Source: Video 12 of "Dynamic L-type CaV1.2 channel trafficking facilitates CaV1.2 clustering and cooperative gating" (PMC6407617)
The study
The authors express the L-type calcium channel CaV1.2 in tsA-201 cells (a human embryonic kidney derived line), film where the channels are and how they move inside the cell and near its surface, and test the role of microtubules and actin filaments.

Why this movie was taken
It is part of the description of untreated behaviour near the plasma membrane. A live vehicle-treated cell expresses CaV1.2 tagged with the red fluorescent protein tRFP (red), together with the accessory subunits β3 and α2δ. It is filmed by TIRF microscopy, which lights only a layer of roughly 100 nm next to the coverslip, so a structure is bright only when it is at or near the membrane. The discrete bright spots are CaV1.2-containing vesicles. Single panel, a small cropped region of the cell footprint. Green and cyan arrows are added by the authors to mark individual vesicles. The printed clock runs from 0.0 to 120.0 s; the stated acquisition rate is 5 frames per second. Room temperature. Scale bar 2 µm.

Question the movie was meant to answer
How do individual CaV1.2 vesicles behave at or near the plasma membrane over time, and does this differ between vesicles?

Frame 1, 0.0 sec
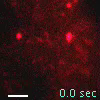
CaV1.2 is a large membrane protein that opens on depolarisation and lets calcium in. It is made in the endoplasmic reticulum, where it assembles with its partners: β3 binds the channel on the cytosolic side and is known to favour its export and stability, while α2δ is largely extracellular and raises surface expression. From the Golgi or from endosomes, vesicles carry channels outward, typically by motors along microtubules, then through cortical actin, where they may tether, fuse, or turn back. This movie follows that last 100 nm or so in an untreated tsA-201 cell, asking whether vesicles pause, travel, arrive or leave, and whether all behave alike.

At the start, three prominent CaV1.2-tRFP structures already lie at or near the membrane, several micrometres apart. One is compact and isolated; another is brighter and elongated, about 1 µm long, so probably a tubular carrier or two vesicles too close to resolve. Most of the footprint holds only faint, patchy tRFP signal, which could be channels dispersed in the membrane, cortical ER, or vesicles deeper in the evanescent field. The region between the two brightest structures contains no comparably bright vesicle. One frame cannot show which are tethered and which are passing through.

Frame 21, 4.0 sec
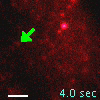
Two CaV1.2 vesicles already behave differently. The brighter one makes a short, fast run, covering about 1 µm within the first 0.8 s, most of it in the first 0.4 s, then stops and stays almost in place for the remaining 3 s. A speed of at least 1.3 µm/s followed by an abrupt halt fits motor transport along a microtubule ending in a pause or tether, though no cytoskeleton is labelled here. Once halted it looks compact, so its earlier elongation, which lay along the direction of travel, was probably motion blur rather than a tubular carrier.

The isolated vesicle instead wanders, ending about 0.7 µm from its start. It loses more than half its signal by 0.8 s, recovers a little at 2.4 s, and is then barely detectable until 4.0 s, at the site the authors mark. Its neighbour stays bright, which argues against general bleaching. An unsteady loss with a partial recovery, and no visible flash or spreading tRFP, suggests it drew back deeper into the cytoplasm, but slow or unresolved fusion remains possible.

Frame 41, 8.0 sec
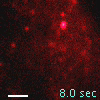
The isolated CaV1.2 vesicle returns to the membrane layer: by 4.4 s it regains clear tRFP signal, within about 0.2 µm of where it had nearly vanished. Loss by fusion is therefore unlikely. The vesicle probably moved a short way deeper and came back, although a second vesicle arriving at the same site cannot be excluded. It then drifts about 0.4 µm by 6.0 s and shifts direction, remaining visible but dimmer at 8.0 s. This slow, wandering path fits a loose tether or hindered diffusion in the actin cortex better than a sustained motor run.

The bright vesicle stays within about 0.2 µm for the whole interval, so its halt is now a prolonged dwell, probably tethered or docked. Another, fainter vesicle is hinted at by 7.2 s and clear at 8.0 s, roughly 2 µm from the wandering one. It probably arrived from deeper, but the authors' arrow partly hid its site beforehand.

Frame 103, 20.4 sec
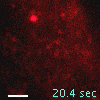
The bright CaV1.2 vesicle ends its dwell by running off, not by sinking in place. After shifting about 0.4 µm by 12.0 s it loses about half its tRFP signal by 14.4 s, then accelerates. Between 14.8 and 16.4 s it travels roughly 2.4 µm in one general direction, about 1.5 µm/s, fading to the limit of detection on the way. That speed fits a motor carrying it off along a microtubule that leads deeper, so its tether was reversible; no spreading tRFP suggests fusion. A new vesicle appears at 20.0 s and is bright by 20.4 s, about 1.4 µm from where the runner was last seen. It could be the same vesicle returning, since the runner had headed toward that part of the cell, but more than 3 s pass without a trace.

The wandering vesicle makes a distinct contact. Its signal doubles at 10.0 s, it holds within about 0.3 µm while dimming a little from 11.6 s, and it vanishes between 12.4 and 12.8 s. No tRFP halo replaces it, so abrupt departure fits better than full fusion, although a quick event between frames could be missed. A spot about 0.5 µm away at 18.0 to 18.4 s hints at another return. The fainter vesicle is gone by 9.2 s.

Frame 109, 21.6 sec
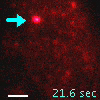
The newly arrived CaV1.2 vesicle settles deeper into the membrane layer instead of passing straight through. Its tRFP signal climbs over the first 0.8 s and stays high, while it creeps about 0.3 µm over 1.2 s. Since excitation falls off steeply with depth, the vesicle has probably moved some tens of nanometres closer to the membrane. At about 0.25 µm/s, it is much slower than the earlier runs, which fits capture or drag in the actin cortex, or a motor nearing a pause. The signal stays compact, with no spreading into the surrounding membrane, so nothing here shows fusion. Whether this is the earlier vesicle returning remains open.

A faint structure, probably a dim vesicle, moves about 0.4 µm in 0.4 s, then slows and fades. Near the cell edge, another spot becomes distinct only at 21.6 s, possibly a new arrival, but one frame is weak evidence. Vesicles thus differ in both speed and approach at the same moment.

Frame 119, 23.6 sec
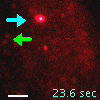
The bright CaV1.2 vesicle keeps working its way into the membrane layer and then slows almost to a stop. It creeps on in the same direction at about 0.25 µm/s until 23.2 s, then barely moves. Its tRFP core fluctuates at first but is clearly brighter at 23.2 and 23.6 s. Closer approach combined with slowing fits a vesicle being captured, probably by cortical actin or a membrane tether, after slow transport. The signal stays compact, so this looks like docking at most, with no sign of fusion.

Dimmer structures come and go much faster. The spot near the cell edge is gone by 22.0 s, so the possible arrival noted earlier was at best a very brief visit. Another compact spot appears about 3 µm from the bright vesicle only at 23.6 s, probably a vesicle entering the layer, though one frame cannot confirm it. The authors mark a second site at 23.6 s, but only faint signal lies there, so a vesicle is not yet convincing.

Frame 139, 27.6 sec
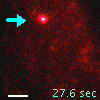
CaV1.2 vesicles now show contrasting stays at the membrane. At the second marked site, where no vesicle was convincing at 23.6 s, one begins to appear at 24.0 s and is clear by 24.8 s. It shifts only about 0.2 µm through 26.4 s, then is gone by 27.2 s. Arrival and departure with little lateral travel suggest it moved mainly in depth, held briefly by a weak tether. No tRFP spreads around it, so retreat is more likely than fusion, although a quick fusion could fall between these frames.

The bright vesicle stays strongly lit and compact, drifting only about 0.25 µm over 4 s. That is roughly a quarter of its earlier speed, and it supports capture or docking.

The spot that appeared at 23.6 s was a real vesicle, but a passing one: it moves about 0.4 µm by 24.0 s and, much fainter, about as far again in the same direction by 24.4 s. At roughly 1 µm/s this is probably a motor run dipping briefly into the layer. A separate dim vesicle is already present at 24.4 s, about 1.6 µm away on the opposite side, and it keeps its place to within about 0.2 µm through 27.6 s.

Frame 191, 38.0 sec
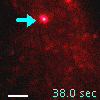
The bright CaV1.2 vesicle is now held almost still at the membrane. It shifts only about 0.1 µm in 10.4 s, several times slower than its last drift, and it has stayed in the membrane layer for more than 17 s since appearing. That strengthens the case for a firm tether or dock, probably in cortical actin or at a membrane contact. Its tRFP core is a little dimmer after about 31 s, which could be bleaching or a slight retreat, but the vesicle stays compact with no spreading signal. Long residence has therefore not led to visible fusion.

A second vesicle, cut by the edge of the crop, is present by 29.6 s and remains in place through 38.0 s, so prolonged dwelling is not unique to one vesicle.

Between these stable sites, a dim vesicle brightens at 29.6 s after moving about 0.6 µm, then fades. Faint spots recur nearby until 38.0 s, suggesting one loosely confined vesicle bobbing in depth, or successive visitors.

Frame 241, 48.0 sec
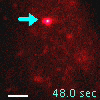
The bright CaV1.2 vesicle stays at the membrane but its hold loosens. It creeps only about 0.15 µm up to 44.8 s, then covers roughly 0.3 µm by 48.0 s. At about 0.1 µm/s this is still far below the motor-like run, and its tRFP core stays bright after more than 27 s, so it has not retreated. A flexible tether, or a cortex remodelling around it, probably lets it slip sideways.

At 44.8 and 46.4 s a faint extension reaches about 0.6 µm to one side, and the vesicle then shifts that way. This could be a thin tubule or a dim vesicle alongside; dispersal of channels after partial fusion seems less likely, because the core does not dim.

The vesicle at the crop edge is gone by 39.6 s, so its dwell also ended, unless it only left the crop. Deeper in the footprint, a faint linear structure about 2 µm long at 44.8 and 46.4 s may be a tubular carrier or ER. A dim vesicle nearly 6 µm from the bright one holds its place from 46.4 to 48.0 s.

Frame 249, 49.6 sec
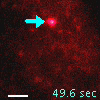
The bright CaV1.2 vesicle changes from creeping to steady sideways travel while staying in the membrane layer. It covers about 0.24 µm by 48.8 s and another 0.22 µm in the same direction by 49.6 s. That is nearly 0.3 µm/s, two to three times its recent speed and similar to its pace when it first settled. Two equal steps in one direction fit slow transport along cortical actin, or along a microtubule with drag from a remaining tether, better than random wandering. The tRFP signal stays compact and loses only a little of its peak, so lateral release has so far come without retreat or visible fusion.

A dimmer vesicle about 2.6 µm away is gone by 48.8 s, when a faint spot lies about 1.2 µm from its site. One fast, motor-like run could link them, but faint signal was already there. The distant dim vesicle holds its place but fades by 49.6 s, perhaps retreating slightly.

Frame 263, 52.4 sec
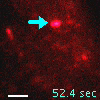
Two fast CaV1.2 carriers now pass through a membrane layer where the long-resident vesicle merely creeps. Near the cell edge, one is absent at 51.2 s and bright at 52.0 s. By 52.4 s its tRFP-rich head has advanced about 0.5 µm, roughly 1.2 µm/s, with a dimmer tail giving a total length near 1 µm. Motion blur accounts for only part of that length if speed is steady, so this is probably a tubular carrier pulled along a microtubule, although two vesicles in file are possible.

Across the footprint, another vesicle shifts about 0.6 µm in 0.4 s and brightens. A faint spot at the crop edge at 51.2 s may be its earlier position. This also fits motor transport combined with approach to the membrane.

The resident vesicle travels about 0.25 µm/s until 51.2 s, then slows while stretching along its path. Such slow motion cannot blur it this much, so it may be deforming against a remaining tether, or be two unresolved vesicles. No fusion-like spread appears.

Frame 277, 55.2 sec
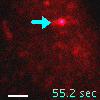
The long-resident CaV1.2 vesicle breaks into directed travel after a hesitation. It moves only about 0.1 µm up to 54.4 s, still stretched, then covers 0.25 µm in each of the next two 0.4 s steps. At about 0.6 µm/s, this is double its fastest creep, so a motor has probably overcome a remaining tether. By 55.2 s its core is compact, with faint tRFP behind and ahead along the same line. The rear signal could be a pulled membrane tail or a dim vesicle left behind; the still-bright core argues against full fusion.

The carrier near the cell edge advances at about 1.2 µm/s until 52.8 s, then slows and dims. Its rear stays nearly in place, leaving a faint, almost stationary line about 1.7 µm long. That excludes motion blur and favours a tubule drawn out along a track.

The third vesicle runs about 1.5 µm in 1.2 s, turning partway, then stops and dims by 54.4 s. It is indistinct at 54.8 s, probably retreating.

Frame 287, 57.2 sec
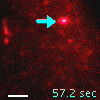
The long-resident CaV1.2 vesicle ends its run and stops again within the membrane layer. It moves about 0.15 µm by 55.6 s, then less than 0.1 µm through 57.2 s, while its tRFP core brightens sharply by 55.6 s and stays compact. Halting with brightening suggests closer approach and recapture by a tether or dock, so the motor-like escape was brief; nothing resembles fusion. The faint trailing signal stays behind, and by 56.0 s it is almost a separate spot about 1 µm away, consistent with a stretched tail thinning or a dim vesicle left behind. The authors' arrow then covers it.

Near the cell edge, the tubular carrier reverses its polarity. Its channels had run one way at about 1.2 µm/s, but now tRFP gathers at the former trailing end: that end brightens from 55.6 s and becomes a broad body by 56.4 to 56.8 s, while the former front is only a thin, dim tail. At 57.2 s a distinct spot lies about 1 µm beyond the body on this new leading side, across a dim gap. Opposing motors could drive such a switch. The tubule may have pinched off a vesicle, but two vesicles in file, or a new arrival, remain possible.

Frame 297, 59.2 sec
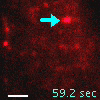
The long-resident CaV1.2 vesicle begins to loosen from its newest stop. It barely moves until 57.6 s, then creeps about 0.3 µm by 59.2 s, while its tRFP core dims step by step. The neighbouring carrier gains signal meanwhile, so general bleaching does not explain this. Slow slip plus dimming fits a flexible tether letting it draw back some tens of nanometres. With no spreading signal, fusion is less likely, though slow channel release is not excluded.

Near the cell edge, the tubular carrier divides its CaV1.2 more clearly between a leading spot and a rear body. The front spot nearly disappears at 58.4 s, then returns by 58.8 s and brightens while advancing at about 0.5 µm/s, as the rear body thins and dims. By 59.2 s they are about 1.4 µm apart, but faint signal still bridges them. That weakens the earlier suggestion of completed pinching: channels may be flowing along a stretched tubule toward scission, or two vesicles may share one track.

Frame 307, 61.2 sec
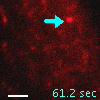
Near the cell edge, the CaV1.2 carrier resolves into two separate parts. The rear body draws back about 0.9 µm by 60.0 s, roughly 1.1 µm/s, then nearly stops. The leading spot moves less than 0.1 µm meanwhile, so the gap widens to about 2.3 µm and no tRFP bridge remains visible. This fits a stretched tubule that has been cut, its rear recoiling or pulled back by a motor, but two vesicles moving independently remain possible. The leading spot dims by 60.8 s and is barely detectable at 61.2 s, without lateral spread. Retreat is more likely than fusion, though a quick release could be missed.

The long-resident vesicle slips a further 0.2 to 0.3 µm and loses about half its tRFP signal between 59.2 and 60.0 s, then holds its position. Either it has been retethered deeper in the layer, by perhaps several tens of nanometres, or it has shed part of its channels. With the arrow absent at 60.0 s, a dim spot shows about 1.7 µm behind it, where the trailing signal had been, with no clear connection. This suggests a separate vesicle or severed tail was left behind, although a new arrival is possible.

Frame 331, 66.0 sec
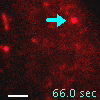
Near the cell edge, the CaV1.2 vesicle that seemed to be retreating returns to the membrane layer. It regains strong tRFP signal by 62.0 s, about 0.1 µm from where it dimmed, then stays bright and drifts only some 0.4 µm by 66.0 s. This rules against its dimming having been fusion, unless a second vesicle took its place, and fits a tether that lets it bob in depth.

The rear carrier fades from 62.0 s and is barely detectable until about 64.4 s. It then stretches from a short body into a straight line about 1.6 µm long by 66.0 s. Its front moves toward the returned vesicle at roughly 0.7 µm/s while its rear hardly advances. That is too slow for motion blur, so a motor is probably pulling out a tubule again, perhaps along the same track; a clear gap remains between them.

The long-resident vesicle did not simply hold: it creeps at about 0.1 µm/s, dims until 65.2 s, then brightens and rounds up at 66.0 s, probably moving closer to the membrane again.

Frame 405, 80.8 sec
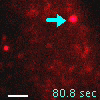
The long-resident CaV1.2 vesicle is recaptured nearer the membrane. It shifts about 0.2 µm between 68.4 and 71.2 s as its tRFP signal rises by about 40%, then stays within about 0.1 µm to 80.8 s. It remains dimmer than in its first hold, by roughly a quarter, so it may sit deeper than before, have bleached, or carry fewer channels; a second vesicle may also have joined it. No tRFP spreads into the membrane.

Near the cell edge, the stretched tubule now travels as a unit toward the returned vesicle. Front and rear both advance at about 0.7 µm/s, as expected of a motor-drawn carrier on a track. By 67.6 s it has thinned and its front comes within the resolution limit of the vesicle; at 68.0 s only fragments remain. The vesicle barely moves and does not brighten, which argues against its receiving that cargo, so the carrier probably passed it deeper. A faint spot about 1 µm short of it recurs later.

A dimmer vesicle wanders at a few tenths of a micrometre per second, turns, fades and is gone by 73.2 s, probably retreating. About 3 µm from the long-resident vesicle, a faint signal persists from 71.2 s, possibly loosely tethered vesicles or cortical ER.

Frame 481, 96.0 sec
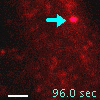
The two long-held CaV1.2 vesicles now part ways: one stays docked and the other runs off. The long-resident vesicle shifts only about 0.1 µm in 15 s and keeps a strong tRFP core, extending its stay in the membrane layer to about 75 s. Its tether or dock is evidently stable, and even this long residence shows no visible fusion.

Near the cell edge, the returned vesicle keeps within about 0.2 µm and stays bright to 87.2 s. By 87.6 s it has jumped at least 0.4 µm, still bright, to the border of the filmed region, and at 88.0 s it is gone. It most likely ran out of view at 1 µm/s or more, so a motor probably took over when its tether let go after about 26 s; retreat in depth or fusion is not needed to explain the loss. A much dimmer spot is already separate at 87.6 s, while the bright vesicle is still visible. It is therefore another structure, either a neighbour hidden by the glare or a piece left behind, and it stays within about 0.2 µm to 96.0 s, brightening slightly.

The faint signal about 3 µm from the resident keeps flickering and changing shape, still fitting loosely held vesicles or cortical ER.

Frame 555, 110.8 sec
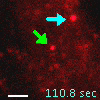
A new CaV1.2 vesicle enters the membrane layer about 3.6 µm from the resident vesicle. Faint signal drifts about 0.6 µm toward the site between 108.8 and 110.0 s, then a compact, bright spot is there at 110.4 s and is marked by the authors at 110.8 s. The vesicle probably came in sideways through the deeper part of the layer and then rose abruptly to the membrane, although signal this faint could belong to something else.

The resident drifts less than 0.2 µm in about 15 s, extending its stay to some 90 s. Its tRFP core is slightly smaller and dimmer by 110.8 s, which could be slight retreat or bleaching, but its signal does not spread, so a firm dock still fits better than fusion.

A third vesicle, about 8 µm from the resident, is bright by 96.8 s, slips about 0.3 µm by 102.8 s and loses nearly half its signal as it does so. It then holds its place, dim, to 110.8 s, as expected of a looser tether settling slightly deeper.

Near the cell edge, the dim spot left after the bright vesicle's exit flickers, and from 98.4 s another dim spot recurs about 0.6 µm inward, possibly vesicles bobbing in depth or a dim tubule.

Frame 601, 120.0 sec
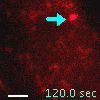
The new CaV1.2 vesicle makes a brief contact and then runs. It stays within about 0.2 µm for some 5 s, dimming slightly from 113.2 s, until 115.2 s. It then leaves sideways, about 0.3 µm by 115.6 s and 1.2 µm by 116.8 s, fading as it goes and barely detectable by 118 s. Departure at about 0.7 µm/s with falling signal suggests a motor drew it off and deeper, roughly back the way the faint signal had come. Its tRFP leaves as a moving spot and does not spread, so the visit looks like touching and leaving, not full fusion; whether a fusion pore opened meanwhile cannot be seen with this tag.

The resident stays within about 0.1 µm and regains a brighter, broader core by 118.4 s, which makes bleaching an unlikely cause of its latest dimming. It probably rocks in depth on a firm dock, having stayed some 100 s without visible fusion. About 1.8 µm from the visitor's site, a dim vesicle flickers but keeps its place.

In this cell, nearness to the membrane alone thus does not commit a vesicle to delivery: some dock, some bob, and others leave.

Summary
CaV1.2 channels travel in vesicles, and in other cells the channel lies along microtubules inside the cell and along actin filaments at the cortex (PMC6135870). This movie shows only the last ~100 nm. One bright vesicle ran about 1 µm within 0.8 s, paused for over 10 s, then ran off about 2.4 µm at roughly 1.5 µm/s, fading by 16.4 s. A similarly bright one appeared at 20.0 s and stayed 100 s. It crept inward and brightened (to 23.6 s), was nearly still to 38.0 s, slipped and then ran at up to about 0.6 µm/s (48–55.2 s), stopped, lost much of its signal (57–60 s), recovered partly, and was nearly immobile from 71.2 s. Other vesicles made shorter visits: one flared for about 2.5 s and vanished within 0.4 s (10.0–12.8 s), one lasted about 3 s (24.0–27.2 s), and one touched for 5 s and then ran off (110.4–116.8 s). Near the cell edge, a carrier ran at about 1.2 µm/s, stretched, shifted its channels to its former rear and seemed to divide (51.6–61 s). One resulting vesicle held for about 26 s and then ran out of view (87.6 s). No clear fusion was visible.

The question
Vesicles clearly differ, both from one another and over time. The authors separate brief "kiss and run" visits from "kiss and stay/linger", and the movie shows both. The resident stays in the membrane layer from 20.0 to 120.0 s, moving about 4 µm overall (compare 20.4, 52.4, 61.2 and 120.0 s), while others visit for seconds. Some creep at 0.1–0.3 µm/s, others run near or above 1 µm/s, and the same vesicle can creep, run and hold. At least three bright vesicles ended their stay by running sideways (15, 87 and 115 s), not by fading in place. The movie therefore answers the descriptive question clearly for this small region, but what the behaviour means only partly. Motors, tethers and fusion are inferred, not labelled. At 0.4 s between the frames examined a quick fusion could be missed, vesicles can leave the crop, and identity across gaps is uncertain.

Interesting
First, the resident's long stay without visible fusion could mean it is a recycling endosome, not a delivery vesicle. This is a guess. In HL-1 cells endogenous CaV1.2 overlaps Rab11a but not Rab7 or LAMP1 (PMC6135870), whereas ventricular myocytes are reported to hold it on Rab4, Rab11 and Rab7 endosomes (PMC8197997). Co-label these markers, and place a pH-sensitive tag on the channel's extracellular side to report fusion.

Second, the carrier near the cell edge was drawn into a line about 1.7 µm long, then parted as its rear withdrew 0.9 µm (52.4–61.2 s). A line formed again by 66.0 s and travelled as a unit up to the returned vesicle by 67.6 s, without brightening it. Motors may pull tubules that are then cut, sorting channels between the pieces. I am confident of the stretching and reversal, less of scission, since two vesicles could share a track. Test with labelled microtubules, faster imaging and dynamin or kinesin inhibition.

Third, some vesicles dim and recover nearly in place (near 3–5 s and 61–62 s), suggesting elastic tethers. I am moderately sure, since replacement by another vesicle is possible. Test with multi-angle TIRF for depth, photoconvertible tags for identity, and actin disruption.

